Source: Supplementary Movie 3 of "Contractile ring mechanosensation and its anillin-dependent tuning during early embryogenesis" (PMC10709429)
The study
The authors film C. elegans one-cell embryos (zygotes) dividing, without compressing them, and measure contractile ring closure and movement of the cell cortex from the same 4D recordings. The ring in this cell closes off-centre; the side that furrows first is called leading, the opposite side lagging.

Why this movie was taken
It illustrates measurement of cortical flow by particle image velocimetry (PIV). White/grey signal is cell-surface non-muscle myosin II (NMY-2::GFP); yellow arrows are PIV flow vectors. Three labelled panels: leading cortex (left), lateral view (middle), lagging cortex (right). The views are projections of half the image stack, rotated to face each side. Anterior is left in the paper's figures. The red surround is not explained; it is probably the area excluded from PIV. No mutant or RNAi is stated for this embryo. Stacks were taken every 5.6 s with 1 µm z-steps; the clock is in seconds relative to cytokinesis onset. No scale bar.

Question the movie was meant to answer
How does cortical myosin move on different sides of the cell surface before and during division, in which directions and when?

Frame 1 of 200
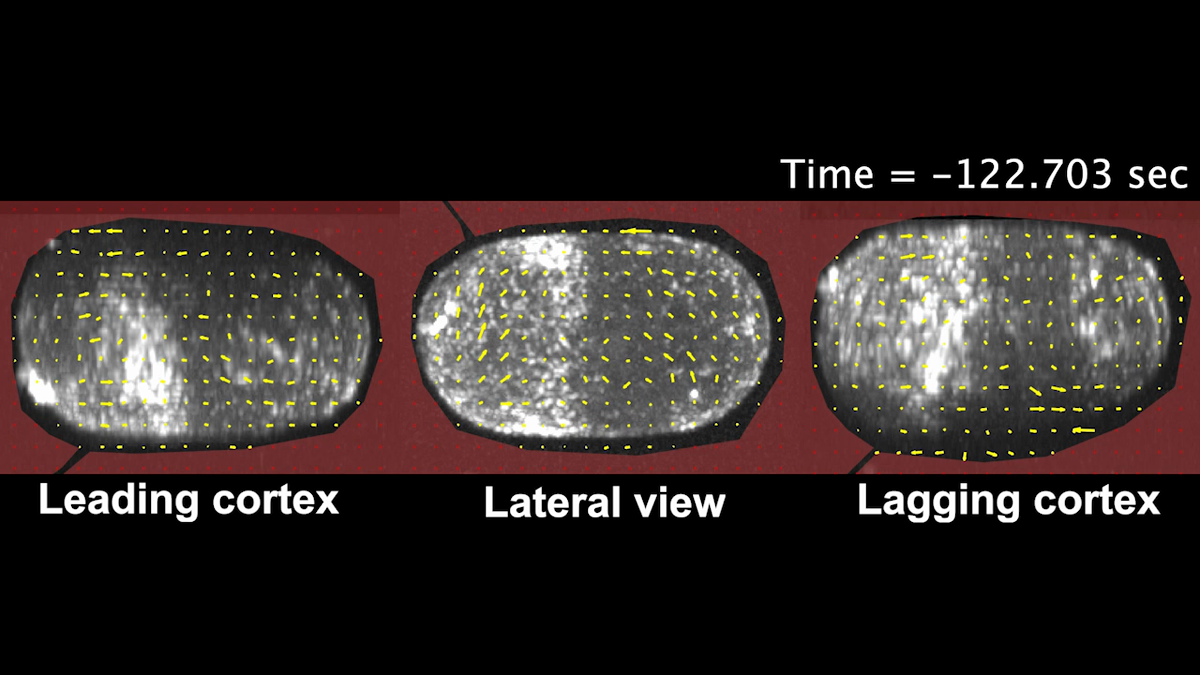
The C. elegans zygote carries a thin actomyosin cortex beneath its membrane, in which NMY-2 motors pull on actin filaments. Because the cortex is a connected, viscous sheet, a region that contracts more strongly draws in its neighbours, producing flow. From other work, polarizing flows first concentrate myosin in the anterior; after anaphase onset, spindle signals activate RhoA at the equator, where NMY-2 helps build the contractile ring, while Aurora A lowers contractility at the poles and displaces the RhoA activator ECT-2 preferentially from the posterior cortex (PMC9799973). Here the ring will close off-centre, so the experiment asks whether cortex on the leading and lagging sides moves differently, and when.

About two minutes before cytokinesis onset, the cell is still polarized and unfurrowed, probably in mitosis before anaphase, though no spindle is labelled. NMY-2 fills the anterior half as dense foci and stops rather sharply near mid-cell in the lateral view, with a weaker population at the posterior pole. Myosin is densest toward the posterior edge of that anterior domain, but this is probably the polarity boundary rather than a ring. Flow vectors are mostly short and locally discordant, so no coherent cell-wide flow is evident. The vertical streaking of foci in the rotated views probably reflects coarse z-sampling, not aligned filaments.

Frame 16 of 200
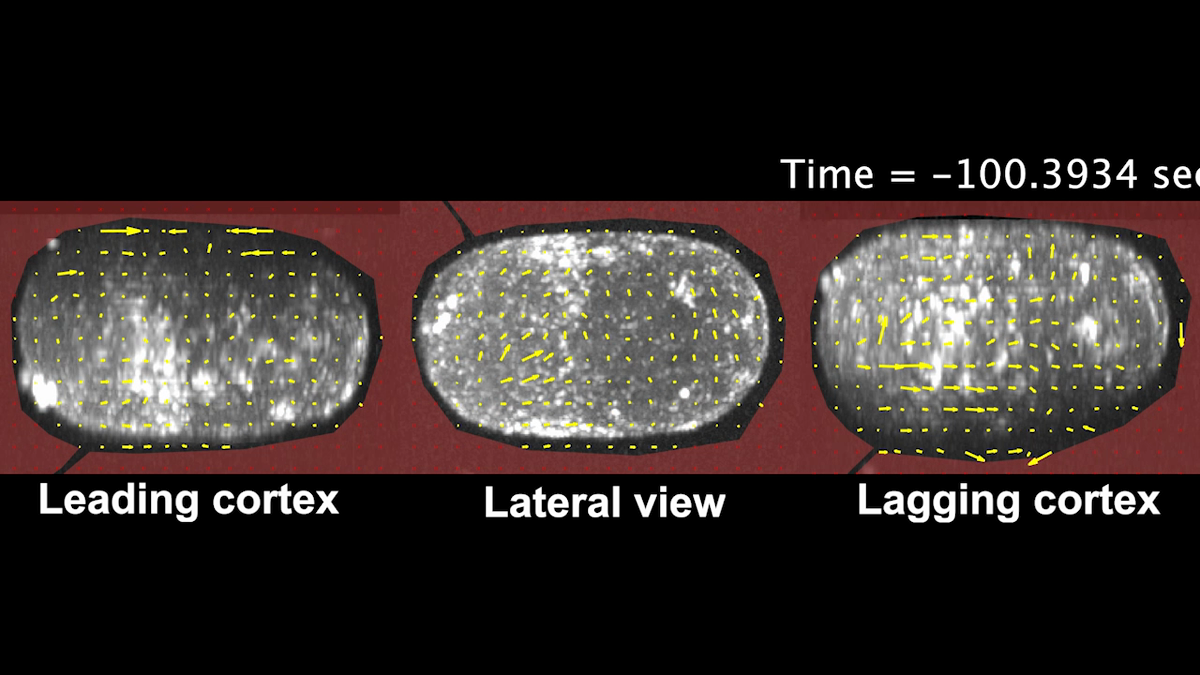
The zygote is dismantling its polarized anterior myosin cap, while the lagging cortex begins flowing toward the cell middle. NMY-2 foci thin out across the anterior half, and the once-sharp mid-cell boundary blurs. New clusters appear in the posterior half in the lateral and leading views, so myosin is becoming more evenly distributed. Loss of the dense band supports the reading that it was a polarity boundary, not an early ring.

From about −111 s, vectors over the myosin-rich anterior of the lagging face align posteriorly, while those beyond mid-cell stay shorter and more mixed; on the leading face, well-labelled cortex shows little coherent flow. The long vectors along dim margins are unreliable, since PIV has little myosin texture to track there.

The cell is probably nearing or entering anaphase. Anterior cortex may be relaxing, perhaps through the Aurora A-dependent polar clearing known from other work, letting it be drawn toward a more contractile middle. With no furrow or equatorial band yet, that pull is unproven.

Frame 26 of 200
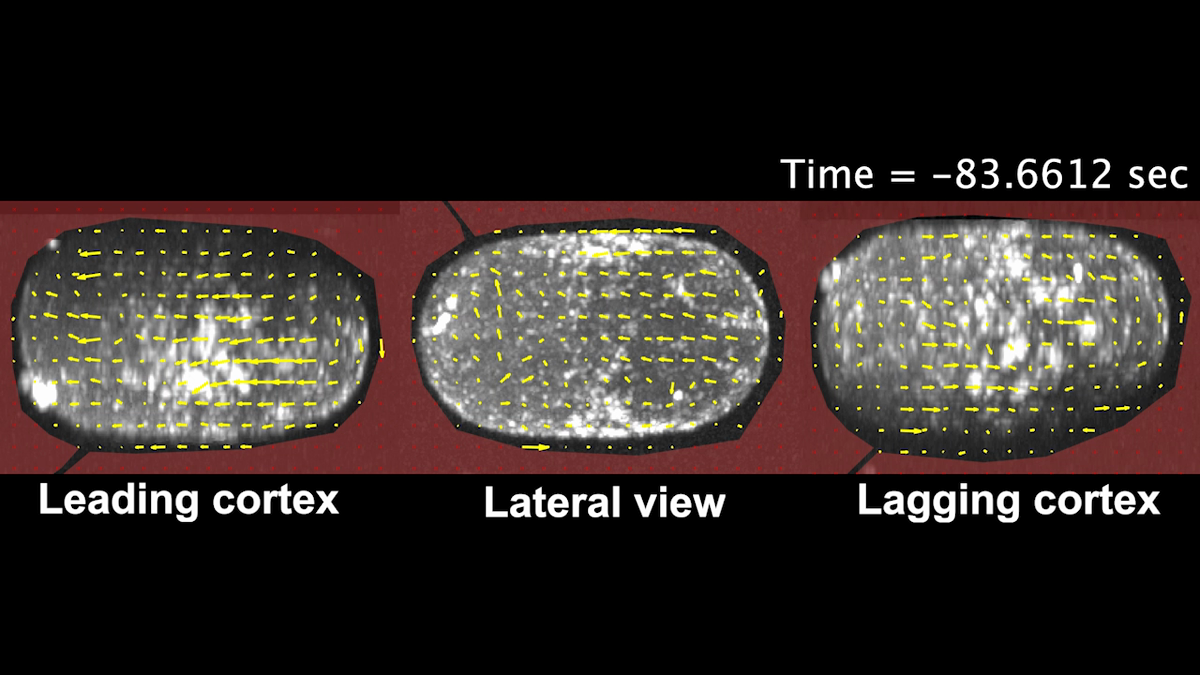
The zygote is now gathering cortical myosin at mid-cell, probably the first equatorial zone, and cortex starts to converge there. On the lagging face, posterior-directed flow strengthens and spreads past mid-cell by about −95 to −89 s. By −84 s it is shorter and meets anterior-directed flow from the posterior half, near a cluster of large NMY-2 foci. The lateral view shows myosin patches at both mid-cell margins, but no furrow.

The leading face behaves differently: anterior-directed flow appears in its posterior half around −89 s and is strong by −84 s, with anterior vectors also pointing anteriorly. Opposite flows on the two faces argue against simple whole-cell drift. The leading myosin patch nevertheless shifted posteriorly while tracked flow was weak, so local recruitment and loss, or missed motion, probably contributed.

Convergence fits anaphase RhoA activation making the equator more contractile, with polar relaxation helping, but neither is measured here.

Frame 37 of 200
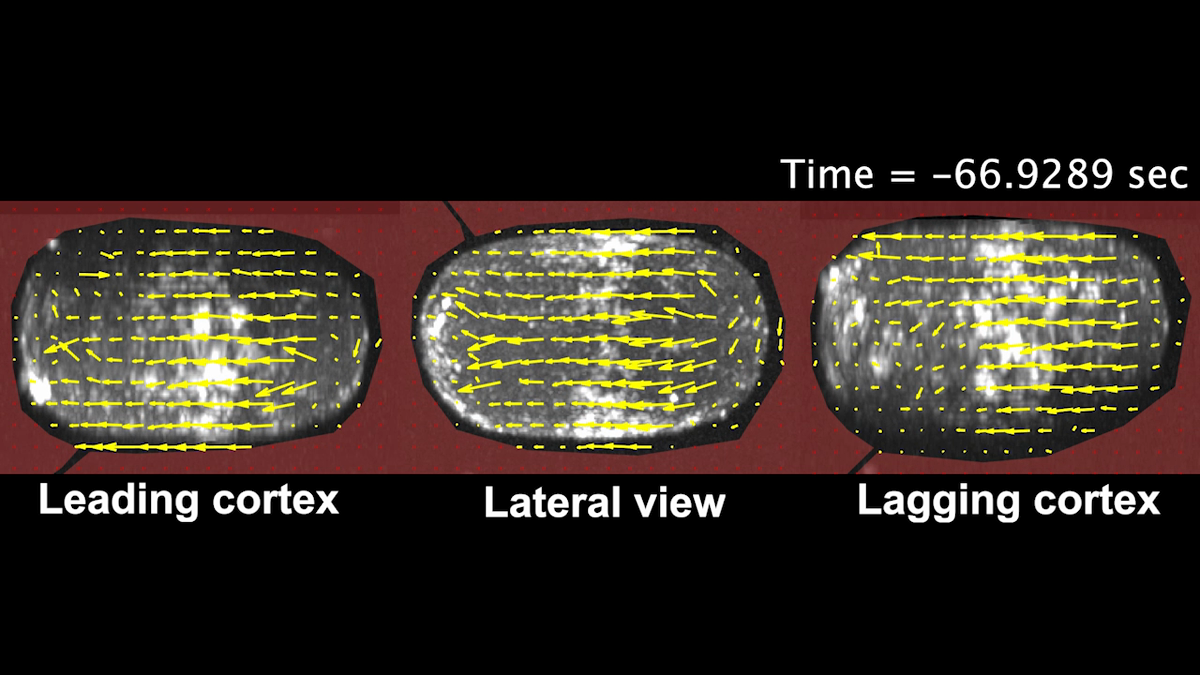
The posterior cortex now flows anteriorly on every side, and the convergence seen on the lagging face proves transient. There, posterior-directed flow is nearly gone by −78 s, anterior-directed flow dominates the posterior half by −72 s, and by −67 s it crosses mid-cell and extends into the anterior half. The leading face reached comparable flow one or two time points (about 6 to 11 s) earlier, so the two sides differ slightly in timing.

Meanwhile NMY-2 sharpens into a mid-cell band in all views, still without a furrow. Individual lagging foci behind the band travel with the flow, advancing about 1.5% of embryo length per 5.6 s; the arrows are drawn several times longer than that. Flow slows anterior to the band, so cortex is probably compressed there, concentrating transported myosin, with local recruitment adding an unknown share. In other work, loss of ECT-2 from the posterior cortex triggers such anterior-directed myosin flow (PMC9799973); tension is unmeasured here.

Drift of the embryo cannot explain this, because a bright spot on the posterior lagging surface barely shifts while neighbouring foci stream past it. NMY-2 also persists at the anterior pole, so clearing is incomplete.

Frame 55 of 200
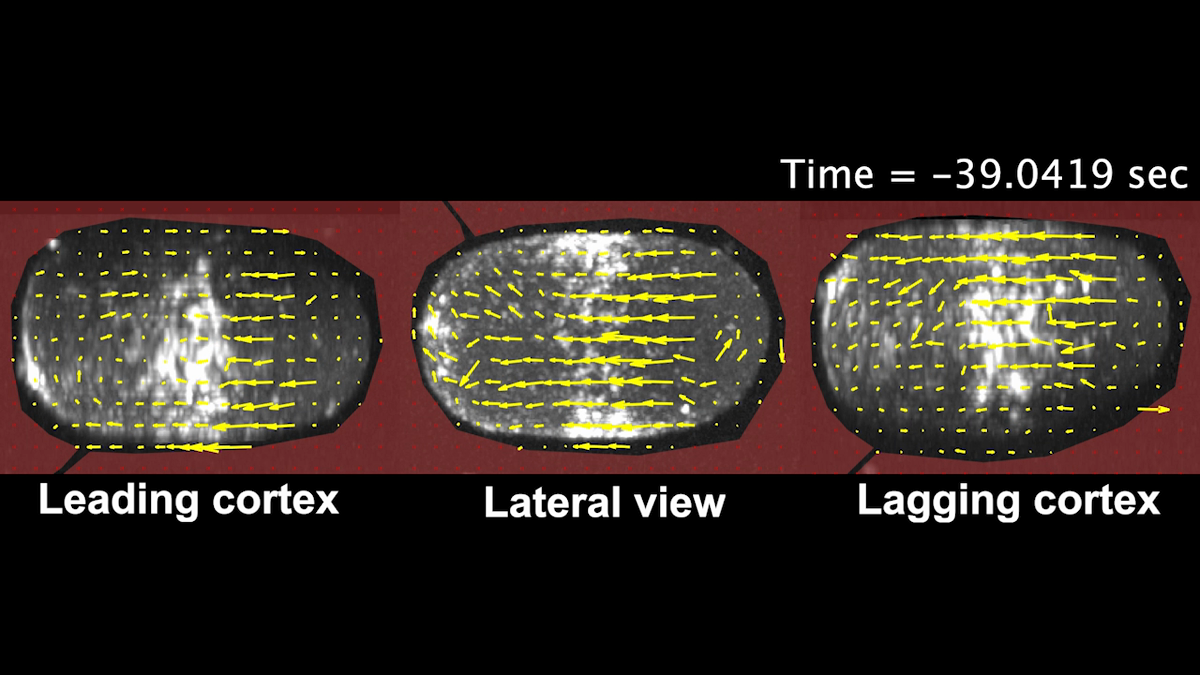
The equatorial cortex is consolidating into a denser NMY-2 band, fed mainly by sustained anterior-directed flow from the posterior half; no furrow is visible yet. On the leading face, the band sharpens while the posterior cortex becomes sparsely labelled. Its anterior-half flow fades, and a few short vectors point posteriorly at −39 s, possibly the start of two-sided convergence, though they are weak.

The lagging face still carries anterior-directed flow through the band, weakening in places by −39 s. Its foci really travel: between −61 and −39 s those behind the band advance about 7% of embryo length and those inside it about 4 to 5%. Myosin therefore piles up as it enters the band, so transport and compression probably supply much of it, though recruitment from the cytoplasm is not excluded.

Around −61 to −56 s, vectors tilt sideways in the same sense on all three views, then realign. On the lateral face the band and posterior half shift toward the lagging side while the anterior half hardly does, so PIV error alone is unlikely. It could be a brief cortical rotation or a small roll; in other work, rotational flow is induced mainly when embryos are compressed (PMC6803361), and this one is not.

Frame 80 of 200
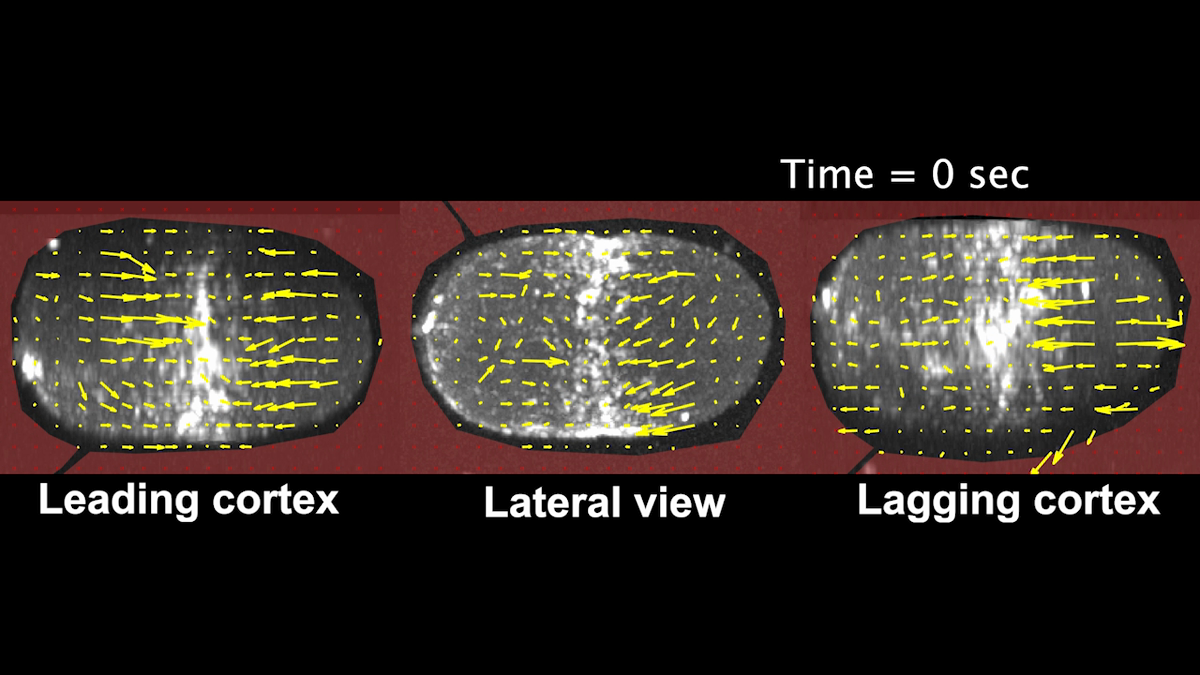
At the onset of cytokinesis, the leading cortex changes from one-sided to two-sided convergence. Anterior-directed flow from its posterior half persists; weak posterior-directed flow appears in its anterior half by about −11 s and is strong at 0 s, meeting the posterior inflow at a narrower NMY-2 band. The band is therefore probably now pulling in cortex from both sides, compacting the nascent ring, although no clear furrow is visible.

The lagging cortex is less organized. Its anterior-directed flow weakens by −22 s and becomes disordered by −16 s. Weak posterior-directed flow appears anteriorly by −11 s, and anterior-directed flow returns behind the band at 0 s. Its myosin stays broad and patchy, perhaps reflecting weaker or later compaction. The large foci inside the lagging band have nearly stopped, as the short vectors over them report; the longer arrows lie mostly behind the band, over dimmer cortex. Diverging vectors toward the dim posterior pole could mean stretching, but tracking is poor there.

Sideways tilts recur and reverse in the lateral view, pointing mainly toward the lagging side around −6 s. Bright bodies at the anterior pole shift that way by only about 3% of embryo width, so a small wobble seems likelier than sustained rotation.

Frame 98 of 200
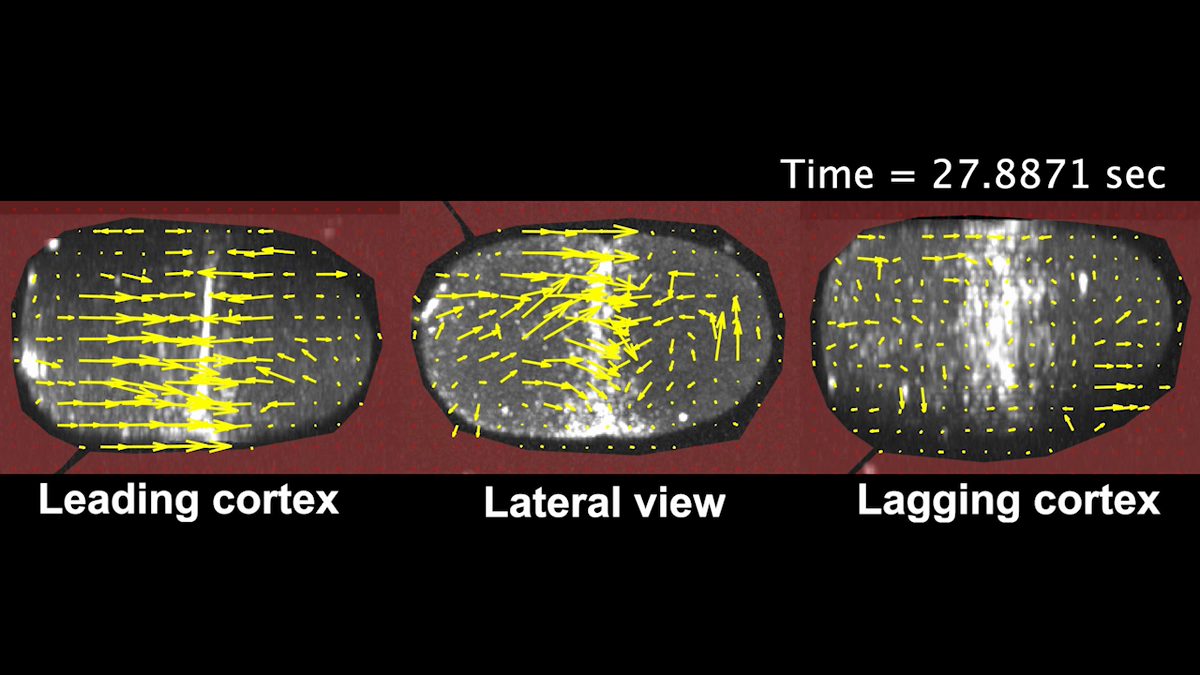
The zygote now compacts its ring on the leading side first, while the lagging side stays loose. On the leading face, NMY-2 condenses into a thin, continuous line as cortex converges on it. Inflow comes mainly from the posterior half until about 11 s; posterior-directed flow from the anterior half then grows, reaching about 2% of embryo length per 5.6 s from 17 to 28 s. Probably the ring is contracting and pulling in sparsely labelled, more compliant cortex, with inflow and alignment perhaps reinforcing compaction.

On the lagging face, a burst of anterior-directed flow at 6 s fades, and by 28 s vectors are mostly short and the band remains broad. In the lateral view the band narrows most near the leading margin, but furrowing is slight at most.

At 17 to 22 s the lateral cortex also swings toward the leading side, more in the anterior half than the posterior, and the lagging vectors turn with it at 17 s. Bright bodies at the anterior pole, probably polar-body remnants, shift the same way by about 6% of embryo width, against about 2% for a spot on the posterior surface. A small roll may contribute, but anterior cortex is probably also being drawn around toward the leading side.

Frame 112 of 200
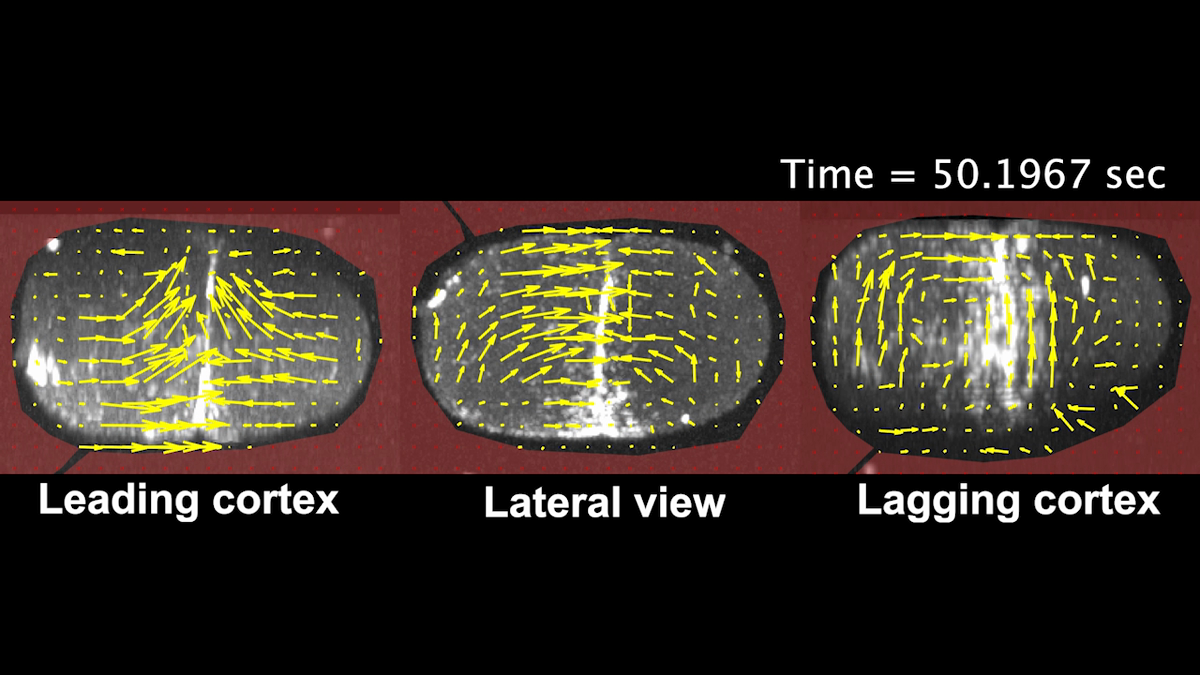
The ring's compaction is now spreading around the cell from the leading side. In the lateral view NMY-2 has drawn into a thin line along most of the band, staying broad and patchy only toward the lagging margin. The leading cortex converges strongly from both halves at 33 s. By 39 to 44 s this flow weakens, most sharply beside the line, where inflowing cortex probably folds into a young furrow and moves in depth, which a projection cannot track. The line's leading end also retreats from the margin in the lateral view, as early ingression would produce. An end-on view of what appears to be the same embryo (Supplementary Movie 1) confirms it: by 50 s the leading arc is about 20% of the cell diameter inward and the lagging arc has not moved.

The lagging cortex starts converging from both sides along one flank at 44 s, as its band narrows modestly there, so compaction seems delayed rather than absent.

At 50 s vectors in all three views tilt in one sense, as rotation about the long axis would produce. Yet the bright bodies at the anterior pole keep shifting toward the leading side while the posterior surface spot holds still, so a whole-embryo roll does not explain it; anterior cortex is probably being pulled around the pole toward the leading furrow.

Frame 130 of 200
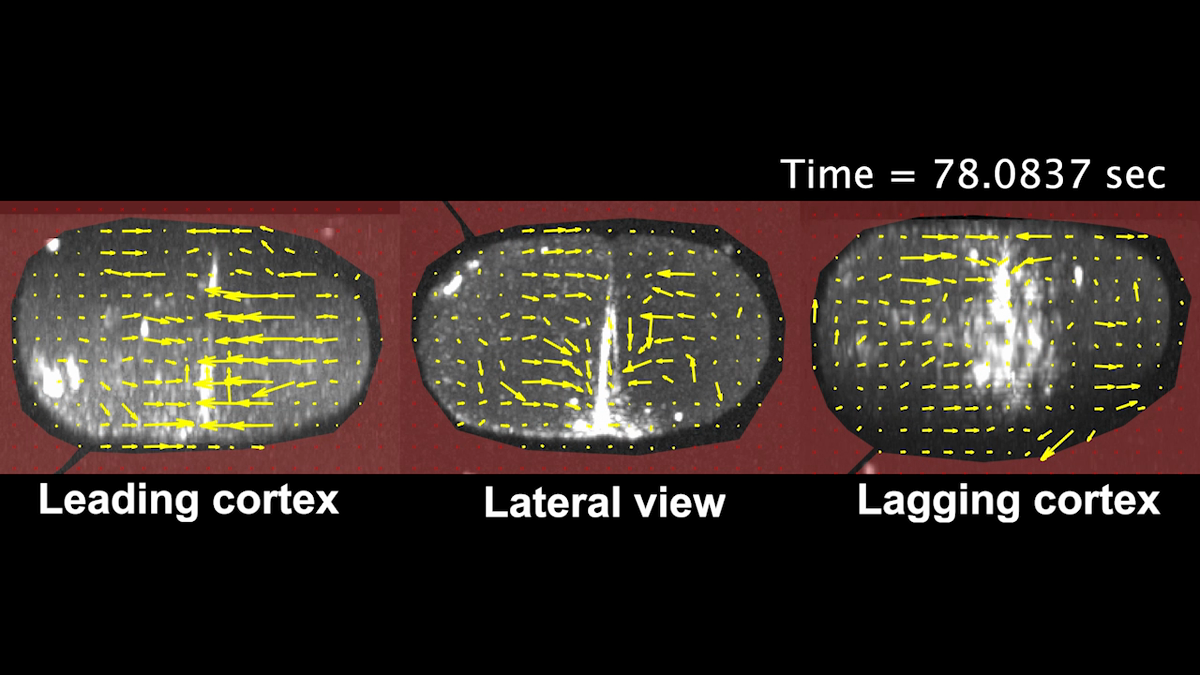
The ring is now ingressing from the leading side, with the lagging side still assembling. In the lateral view the bright NMY-2 line's leading end retreats further toward the lagging side, leaving a faint trail and, by 78 s, a small notch at the margin. On the leading face the line dims centrally, as expected if that arc is sinking inward. The end-on recording, apparently of the same embryo, puts the leading arc more than a third of the way across by 78 s and the lagging arc still at the surface.

The anterior cortex becomes the main visible supplier, though the dim posterior cortex may be undertracked. Posterior-directed flow spans much of the anterior half in the leading and lateral views through 72 s, stops near the ring and weakens sharply by 78 s; on the leading face, flow from the posterior half then dominates. Small anterior foci in the lateral view also advance toward the ring, so this is not just PIV error. Probably the contracting ring draws in softer polar cortex.

The lagging band condenses modestly but stays patchy, with weak, local convergence.

The sideways tilt, mainly anterior, persists to about 61 s as curved paths from the anterior pole to the leading furrow. The bright polar bodies keep moving along that route while the posterior spot stays put, which fits cortex being pulled over the pole rather than a roll of the embryo.

